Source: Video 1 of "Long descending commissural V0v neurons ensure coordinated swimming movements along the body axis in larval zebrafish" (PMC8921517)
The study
The authors use a two-photon laser to destroy MCoD neurons, a class of spinal neurons with long descending axons that cross the midline, in zebrafish larvae. They film spontaneous swimming and record motor nerve activity to test what these neurons do in slow swimming.

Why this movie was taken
It shows one spontaneous swim bout of an intact (non-ablated) fish, the reference for the movies of ablated fish. Behaviour was filmed at 5 days post fertilization, from the dorsal side, with a high-speed camera at 1000 frames per second. It is a single greyscale view with no fluorescent marker; whether this fish is wild type or carries the Tg[evx2-hs:GFP] transgene is not stated. The eyes served as the position reference in the analysis. There is no printed clock or scale bar, and it is not stated whether every captured frame is in the file.

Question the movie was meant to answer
How do the head, trunk and tail of an intact larva move during a spontaneous swim bout, in direction, bending and body shape?

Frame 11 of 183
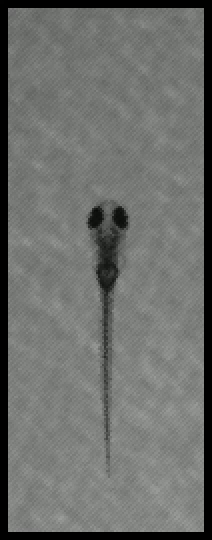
This 5-day zebrafish larva swims in short bouts separated by rests, and its spinal cord generates the rhythm. In larval zebrafish generally, brainstem commands excite spinal circuits, motor neurons drive segmental axial muscle, and commissural inhibition makes the left and right sides contract alternately. Activation is delayed progressively toward the tail, so each bend travels backward and pushes water behind the fish. Slow swimming recruits a particular set of motor neurons and excitatory interneurons. MCoDs belong to it: their axons cross the midline and descend, so they are well placed to carry drive from the rostral cord to the opposite side of the caudal cord. Here that pathway is intact, so this bout sets the reference for head steadiness, tail bending and forward travel after MCoD loss.

The larva now appears to be at rest, or very nearly so. Head, swim bladder region and tail lie along one almost straight axis, so neither side's muscle is visibly shortening more than the other. The two pigmented eyes sit symmetrically across the midline and give heading. The pectoral fins are not resolved and are probably folded against the trunk. A single frame cannot exclude gliding, or motor activity too weak or too recent to have bent the body.

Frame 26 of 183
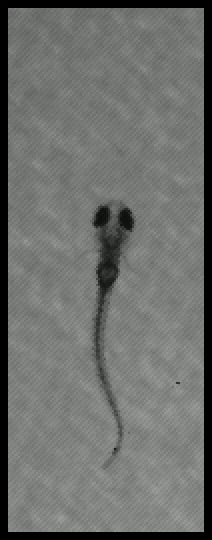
The larva has started its bout: both pectoral fins open together from about frame 14, and within two or three frames axial muscle bends the body into an S. The rostral trunk is concave on the fish's right and the caudal tail concave on its left, so right-sided muscle is probably leading rostrally. The caudal curl appears almost with the trunk bend and is sharper, and the tail tip swings left past its resting line by about 4% of body length. Left-sided caudal contraction, water drag and elastic recoil could each do this. Both bends then shift slightly tailward, consistent with a travelling wave.

The head yaws about 6° right, pivoting near the swim bladder, but the larva has not yet advanced. At about frames 24–26 the right fin starts to fold back while the left stays out laterally, so a paired opening is turning into alternation. Larvae generally use fins with axial bending in slow swimming, so brainstem drive probably starts both together. MCoDs may help carry excitation to the caudal cord, but posture alone cannot show that. If every captured frame is kept, going from straight to S took about 10 ms.

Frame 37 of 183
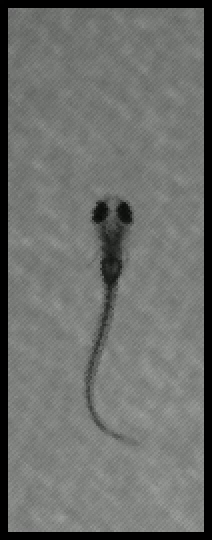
The right-sided bend now travels down the body into the tail, so a wave is passing tailward, as the earlier shift suggested. Its apex moves from the trunk to well down the tail and tightens as it goes, while the left-concave curl ahead of it runs off the tail end. The tip sweeps from left to right, fastest midway through, reaches its right turning point near frame 35 and has just begun to return. Right caudal muscle is probably shortening after rostral muscle, but the thin tail's flexibility and water resistance also shape this curve.

Just behind the swim bladder, the trunk straightens and becomes slightly concave on the left. Left rostral muscle is probably starting the next half-cycle while the right bend persists caudally, as expected from alternating drive with a head-to-tail delay. The head yaws back left to near its starting heading, and the larva creeps forward by about 2% of body length. The right pectoral fin is folded by about frame 30, and the left, extended alone until then, swings back toward the trunk from about frame 33. Intact MCoDs could support the caudal drive, but this movie does not record their activity.

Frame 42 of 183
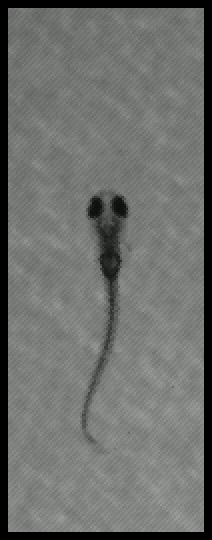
The larva now runs two opposite bends down its body at once, and the half-cycle suspected earlier is now clear. The left-concave curve behind the swim bladder deepens and spreads into the mid-trunk, probably as left axial muscle is recruited segment by segment. The older right-concave bend moves on toward the tail end, leaving only a short hook, and the tip is drawn back leftward. Left-sided contraction upstream may be pulling it over, with elastic recoil and water drag contributing.

The head yaws a few degrees left, now slightly past its resting heading, and the larva advances by about one to two hundredths of a body length, as expected if this wave makes thrust. The left pectoral fin folds away while the right one swings out, mirroring the fin pose during the earlier right trunk bend. This supports fin and axial rhythms being coupled and alternating. Commissural inhibition and MCoD drive could contribute, but neither is measured here.

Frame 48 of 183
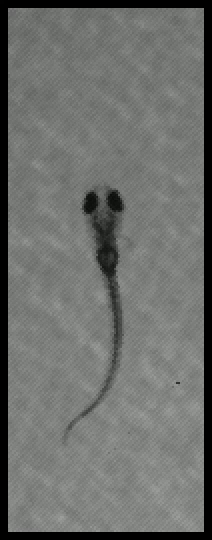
The larva carries the left-concave bend tailward, and it now dominates the body. Its centre moves from the mid-trunk into the caudal half as the mid-trunk bows further right. The older right-concave hook shrinks and slides almost off the tail end. Left axial muscle is probably now active more caudally, with the rostrocaudal delay seen for the right bend. The tip swings left by about 15% of body length in six frames, fastest near the middle. That whip fits left caudal contraction, but elastic recoil and water loading could add to it.

The larva gains about two hundredths of a body length, and its head yaws only about 1° further left, so the large tail stroke is only weakly mirrored at the head. The right pectoral fin opens further, on the outside of the left bend. Directly behind the swim bladder, the body angles slightly rightward, perhaps the first hint of the next right half-cycle. The caudal bend is the output MCoDs might support, but their contribution remains unmeasured here.

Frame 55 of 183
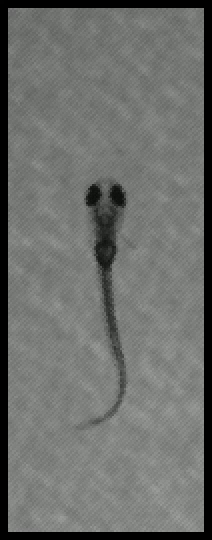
The larva is starting its next right half-cycle at the front while the left bend finishes in the tail. The hint behind the swim bladder at frame 48 is now clear: the rostral trunk is gently concave on the right, probably because right axial muscle there is being recruited again. The left-concave bend moves tailward and tightens, and the old right-concave hook disappears off the tail end. The tip goes furthest left around frame 51, then begins to return slowly, so left-sided caudal drive may be fading, with water drag and elastic recoil also contributing.

The head yaws about 5° right, back near its resting heading, and the larva advances about 2–3% of body length. The S shape resembles frame 26, suggesting one cycle of roughly 30 frames, or about 30 ms if no frames are missing. The right pectoral fin remains extended, so any fin switch lags this new trunk bend. An orderly wave reaching the tail is the intact reference, but it does not isolate the MCoD contribution.

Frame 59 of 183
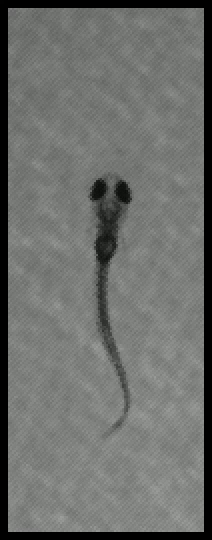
The larva's right half-cycle now takes hold in the trunk and pushes the left bend toward the tail end. Behind the swim bladder, the right-concave curve deepens and spreads into the mid-trunk, probably as right axial muscle is recruited segment by segment. The left-concave bend survives only as a shortening caudal hook. The tip, slow to turn at frame 55, now sweeps steadily rightward by about 11% of body length in four frames. Right-sided contraction upstream could be drawing it over, but elastic recoil and water forces could contribute.

The head yaws about 5° further right, toward the side of the trunk bend, as it did at frame 26, and the larva gains about 2% of body length. The right pectoral fin folds back toward the trunk, confirming that its switch lags the new trunk bend. A left fin stroke is not clearly resolved. This repeat, mirroring the earlier left half-cycle, supports sustained left–right alternation in the intact fish, but does not reveal which interneurons drive it.

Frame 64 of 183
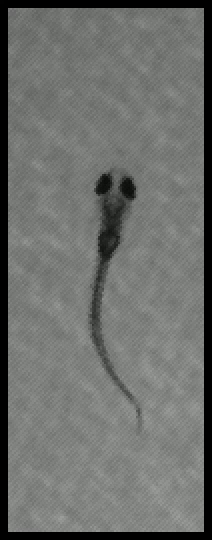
The larva carries the right-concave bend out of the trunk and into the tail, where it now dominates the body. The apex moves tailward by about 8% of body length as the mid-trunk bows left, probably because right axial muscle is being recruited in progressively more caudal segments. The older left-concave hook shrinks to the last bit of tail. The tip sweeps right by about 13% of body length in five frames at a fairly steady rate, which fits spreading right-sided drive, though elastic recoil and water load could add to it.

This posture nearly mirrors frame 48, about 16 frames earlier, supporting the roughly 30-frame cycle and fairly symmetric half-cycles. The body again angles at the swim bladder, now leftward, perhaps the first hint of the next left half-cycle. The head yaws only 2–3° further right while the larva gains about 2% of body length, so a large tail stroke again leaves the head fairly steady. Neither pectoral fin is clearly resolved.

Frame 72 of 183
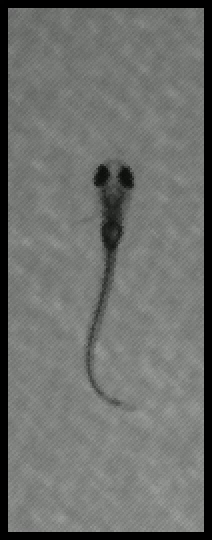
The larva starts its next left half-cycle rostrally while the right bend runs out through the tail. Behind the swim bladder, the leftward angle from frame 64 becomes a gentle left-concave curve, probably because left rostral muscle is being recruited again. The right-concave bend moves into the caudal third and tightens until the tail end lies almost crosswise to the body, and the old left hook disappears by about frame 67. The tip is furthest right near frame 68, then turns back left, gathering speed. Fading right caudal drive, elastic recoil and water load could all contribute to that reversal.

The tip last turned, on the left, near frame 51, so a half-cycle takes about 17 frames, or roughly 30 Hz if none are missing. That lies within the 25–35 Hz of slow fictive swimming in younger larvae [PMC6531463].

The head yaws about 5° left but still points about 4° right of its resting heading, and the larva advances 3–4% of body length. The left pectoral fin is now resolved, extended sideways, mirroring the right fin at frame 55 and strengthening the case for fin–trunk coupling.

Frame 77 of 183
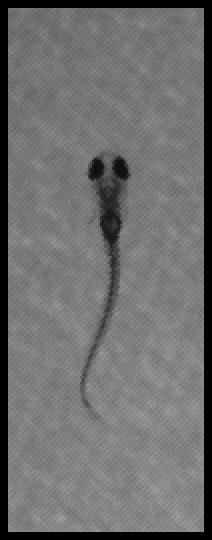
The larva's left half-cycle now takes hold in the trunk and drives the older right bend toward the tail end. The left-concave curve behind the swim bladder deepens and spreads into the mid-trunk, probably as left axial muscle is recruited segment by segment. The right-concave bend shortens to a caudal hook, and the boundary between the two bends moves tailward by about 12% of body length. The tip sweeps left by about 13–14% of body length in five frames, fairly steadily; left contraction upstream, elastic recoil and water load could all help.

The posture mirrors frame 59 and resembles frame 42, supporting the roughly 34-frame cycle. The head yaws about 5° left, and the larva gains about 3% of body length, its fastest travel so far. The bend thus runs down the body several times faster than the fish advances, as expected if it pushes water backward. The left pectoral fin folds toward the trunk, again after the trunk bend began; a right fin stroke is not clearly resolved. The alternation persists, but its interneuron source remains unmeasured.

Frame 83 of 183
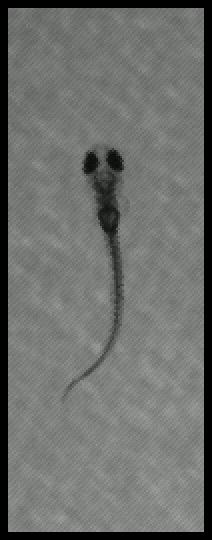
The larva carries the left-concave bend from mid-trunk into the tail, probably as left axial muscle is recruited in more caudal segments. The older right-concave hook shrinks to the last bit of tail, and the tip sweeps left by about 13% of body length in six frames. It slows over the last two, so it is probably nearing its left turning point as caudal force meets water load and elastic resistance.

The posture closely repeats frame 48, 35 frames earlier, supporting the roughly 34-frame cycle. As then, the body angles rightward behind the swim bladder, perhaps the first hint of the next right half-cycle. The head yaws only about 3° further left while the larva gains 2–3% of body length.

The right pectoral fin, unclear at frame 77, now extends as the left disappears against the trunk. The fins therefore switch sides once per trunk half-cycle but after its rostral onset, suggesting coupled fin and axial circuits. Intact MCoDs could support this repeatable caudal bend, though the movie cannot isolate their role.

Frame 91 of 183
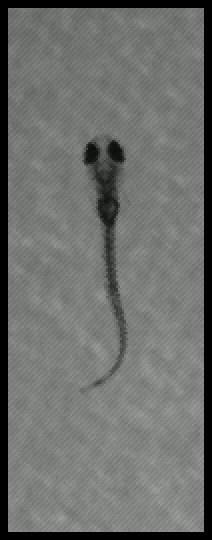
The larva starts another right half-cycle in the rostral trunk while the left bend runs out through the tail. The rightward angle behind the swim bladder at frame 83 becomes a gentle right-concave curve, probably as right rostral muscle is recruited again. The left-concave bend moves tailward by roughly 15% of body length and tightens, and the old right hook is gone by about frame 87. The tip is furthest left near frame 85, then returns slowly before speeding up rightward, as fading left caudal drive, elastic recoil and water load could each produce.

That turn comes 17 frames after the right one and 34 after the previous left one, so the rhythm has held for a full cycle without measurable slowing. The larva gains about 3% of body length. Its head drifts slightly further left until about frame 88, then swings right by only 1–2°, less than the 4–5° at earlier matching stages, perhaps because rostral bending is still building. The right pectoral fin swings out between about frames 84 and 88 and is still extended at frame 91, so it again lags the trunk.

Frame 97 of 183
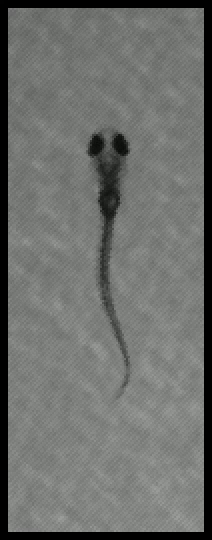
The larva's right half-cycle now spreads from behind the swim bladder into the mid-trunk, probably as right axial muscle is recruited segment by segment. The trunk bows left while the older left-concave bend moves tailward by roughly 10–12% of body length and shortens to a caudal hook. The head yaws about 4° right, back near its resting heading, which supports the idea that rostral bending was still building at frame 91. The larva gains about 3% of body length.

The tip sweeps right fairly steadily, by about 12% of body length in six frames, slower than the 11% in four frames at the matching stage (frame 59). A sizeable hook also remains 12 frames after the tip turned, whereas it was nearly gone at 13 frames last time. The rhythm may therefore be starting to slow or weaken, perhaps as descending drive wanes, though one half-cycle cannot establish this. Neither pectoral fin is clearly extended; the right has probably folded back.

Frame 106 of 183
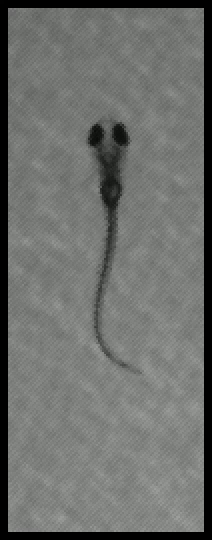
The larva passes the right bend into its tail and begins another left half-cycle rostrally, so alternation continues but at a slightly slower pace. The right-concave apex travels tailward by about a fifth of body length and tightens, probably as right axial drive reaches more caudal segments, while the old left hook runs off the tail end by about frame 103. The trunk behind the swim bladder becomes gently left-concave, probably as left rostral muscle is recruited.

The tip sweeps right, slows, and turns near frame 104, about 19 frames after its last left turn rather than 17. That supports the suspected slowing, although the difference is only a frame or two beyond timing uncertainty. Waning descending drive is one explanation. The caudal bend remains strong, so the bout is not simply collapsing.

The head yaws only about 1° left, after frame 101, against about 5° over the matching stage at frames 64–72, so the head swing is shrinking before the tail stroke does. The larva advances 3–4% of body length. The left pectoral fin is extended at the end, in keeping with the coupling seen before.

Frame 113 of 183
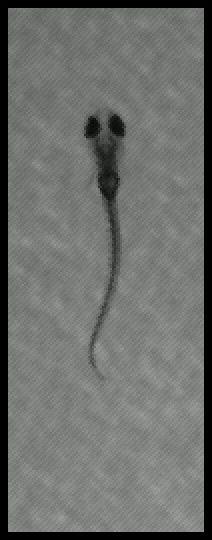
The larva's left half-cycle now takes hold in the trunk, so alternation persists beyond the point where slowing was suspected. The gentle left-concave curve behind the swim bladder deepens and spreads into the mid-trunk, probably as left axial muscle is recruited segment by segment. The older right-concave bend moves tailward by about 15% of body length and shrinks to a small caudal hook.

The tip leaves its right turning point slowly, then sweeps steadily left. In the nine frames after that turn it covers about 16% of body length, against about 19% in the nine frames after the previous right turn (frames 68–77). Slower caudal movement in two successive half-cycles strengthens the case for a waning bout, perhaps through falling descending drive, although weaker muscle force or changed water load could also contribute.

The head yaws only about 2° left while the larva gains about 3% of body length, so thrust continues. The left pectoral fin swings back toward the trunk from about frame 109, again after the trunk bend began.

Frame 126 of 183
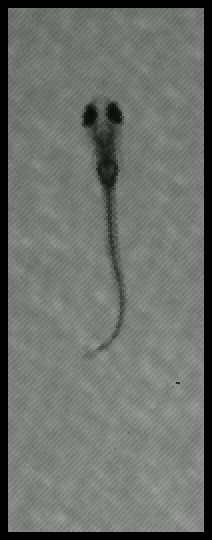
The larva carries the left-concave bend from trunk into tail and is only beginning its next right half-cycle, with signs that forward drive is fading. Left axial muscle is probably active in progressively more caudal segments. The old right hook runs off the tail end by about frame 119, the bend tightens until the tail end lies steeply across the body axis, and the trunk ahead becomes nearly straight, then gently right-concave.

The tip is furthest left near frames 119–121, about 17 frames after its right turn, then starts back slowly. That weakens my case for progressive slowing; the full left-to-left cycle is only slightly longer, about 36 frames against 34.

Forward travel does slow, to about 4% of body length in 13 frames, roughly a quarter below its earlier pace. The head ends about 2° further left rather than swinging right as at earlier matching stages. The right pectoral fin only lifts slightly from the trunk at about frames 118–124, instead of swinging out. Rostral and fin drive may be weakening while the caudal bend persists almost at full strength.

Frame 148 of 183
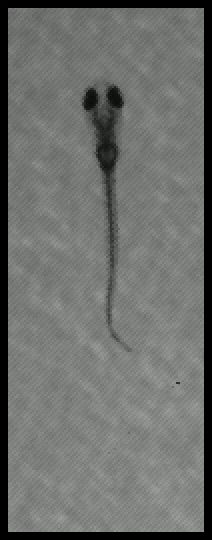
The larva's bout is now running down: the right half-cycle still reaches the tail, but with little bending in the trunk. The old left hook runs off the tail by about frame 137, and the right-concave bend shortens to a small caudal hook, with a nearly straight trunk ahead of it. Right axial drive is probably weaker, particularly rostrally, and the flexible tail may be carrying some of the remaining wave passively.

The tip sweeps right by about 19% of body length in 15 frames, turns near frames 141–144, then drifts back left. That half-cycle took about 22 frames rather than 17–19, so the slowing I doubted at frame 126 now looks real. Falling descending drive would explain both changes.

The larva gains about 6% of body length, and its speed falls by about a third over the interval, to roughly half its mid-bout pace. Heading stays almost constant and neither pectoral fin clearly extends. A very shallow left-concave curve in the trunk could be a feeble next half-cycle or passive recoil.

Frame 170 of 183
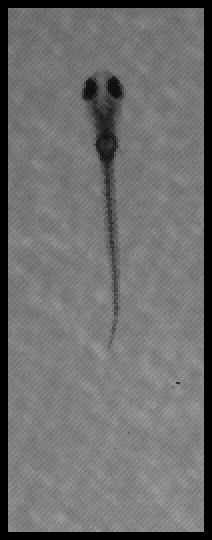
The larva's bout is fading into a glide: one weak left half-cycle runs down the body, and no new right bend is evident behind it. The shallow left-concave curve left open at frame 148 moves from mid-trunk into the caudal third, pushing the old right hook off the tail end by about frame 159. That travel favours a feeble active wave over simple recoil, although a bend can also pass passively down a flexible, moving tail.

The tip sweeps left by roughly 9% of body length, about half the previous stroke, mostly before frame 159. It turns near frame 163 and then barely moves. That is about 20 frames after the last turn, so amplitude is now falling more than rhythm is slowing, perhaps because waning descending drive recruits fewer motor neurons.

The larva advances about 4% of body length, down from 6% over an equal interval, with heading steady and no fin stroke resolved. Much of this is probably residual momentum against drag.

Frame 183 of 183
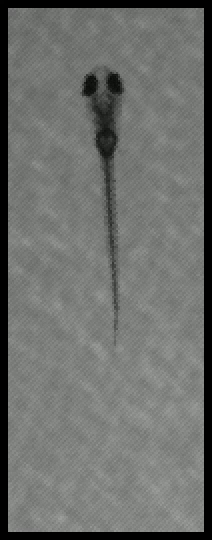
The larva is now gliding to a stop, with no sign of another swim cycle. The last left-concave hook relaxes and the tail tip drifts right by only 2–3% of body length, leaving the body almost straight. In earlier cycles a new trunk bend preceded the tip's return, but here none forms. The straightening is therefore probably passive, from elastic recoil and water flow, although weak right-sided activity cannot be excluded. Spinal rhythm drive to the axial muscle has probably ended or fallen too low to bend the body.

The larva still advances about 1.5% of body length in 13 frames, a slower rate than before, as expected when drag consumes leftover momentum. Heading holds steady and no pectoral fin stroke is resolved.

The intact reference is thus a mainly forward bout of alternating, tailward-travelling bends, with a large tail sweep and modest head yaw, that slows and shrinks before the glide. MCoDs' share in it can be judged only against ablated fish.

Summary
In larval zebrafish generally, brainstem commands start a spinal rhythm; left and right axial muscle then alternate, with activation delayed toward the tail. MCoDs, which cross the midline and descend, could support the caudal part. This larva rests nearly straight at frame 11, opens both pectoral fins together from about frame 14, and is bent into an S by frame 26. From about frame 37 to 113, each bend forms behind the swim bladder, runs tailward and tightens, as the opposite bend starts rostrally. The tail tip turns near frames 35, 51, 68, 85, 104 and 120, a cycle of about 33–36 frames, roughly 30 Hz if no frames are missing. After the paired opening the fins alternate. Forward travel is fastest near frames 71–76, and after about frame 113 it slows and the trunk bends less; the last half-cycles take about 19–22 frames and the tail sweep shrinks. By frame 183 the larva glides, almost straight, about half a body length ahead of its start. Descending drive has probably waned, but no neuron or muscle activity was recorded.

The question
The movie answers this clearly for one bout, seen from above. The larva swims mainly forward; its final body axis is only 2–3° left of the start and its head about 4–5° (frames 11 and 183). The head swings between about 8° right (frames 64–66) and 6° left (frames 86–89), then hardly at all. The trunk bends gently to alternate sides, and the bend grows as it travels, so the tail makes the largest sweep (frames 55, 77 and 113). Left and right half-cycles nearly mirror each other (frames 48 and 64). By the same measure the paper's MCoD-ablated bout (Supplementary Movie 2) swings its head over 20° to each side, while the dorsal-V0v-ablated bout (Supplementary Movie 3) stays within about 9°. That fits a role for MCoDs in keeping the head steady, but it is one bout per condition. The movie cannot show pitch, roll, or variation between bouts or fish.

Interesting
First, the pectoral fins open together at onset (frames 14–24), then alternate until about frame 116, each switching after a trunk bend starts. Earlier work describes each fin opening when the tail bends to the opposite side [PMC3281131]; the paired opening suggests a separate start command. Spinal and fin circuits may be coupled, though water flow could also move the fins. I am fairly sure of the order and unsure of the cause. Paired recordings from fin and axial motor nerves in paralysed larvae would test it.

Second, the bout seems to fade rostrally first. Head swings shrink from about frame 97 and fin strokes and trunk bending from about frame 113, while caudal bending stays near full strength until about frame 126. Caudal drive may outlast rostral drive, or a flexible tail may amplify a weak wave. I am moderately sure of the pattern. Rostral and caudal nerve recordings at bout end, with many bouts tracked, would separate these.

Third, the first visible bend is already an S, with right rostral and left caudal curvature (frames 20–26). Early crossed descending excitation could contribute, but the MCoD-ablated bout starts with a similar S, so MCoDs are probably not needed for it; recoil and drag could explain it. My confidence is low. Bilateral caudal recordings at bout onset, before and after MCoD ablation, would test it.

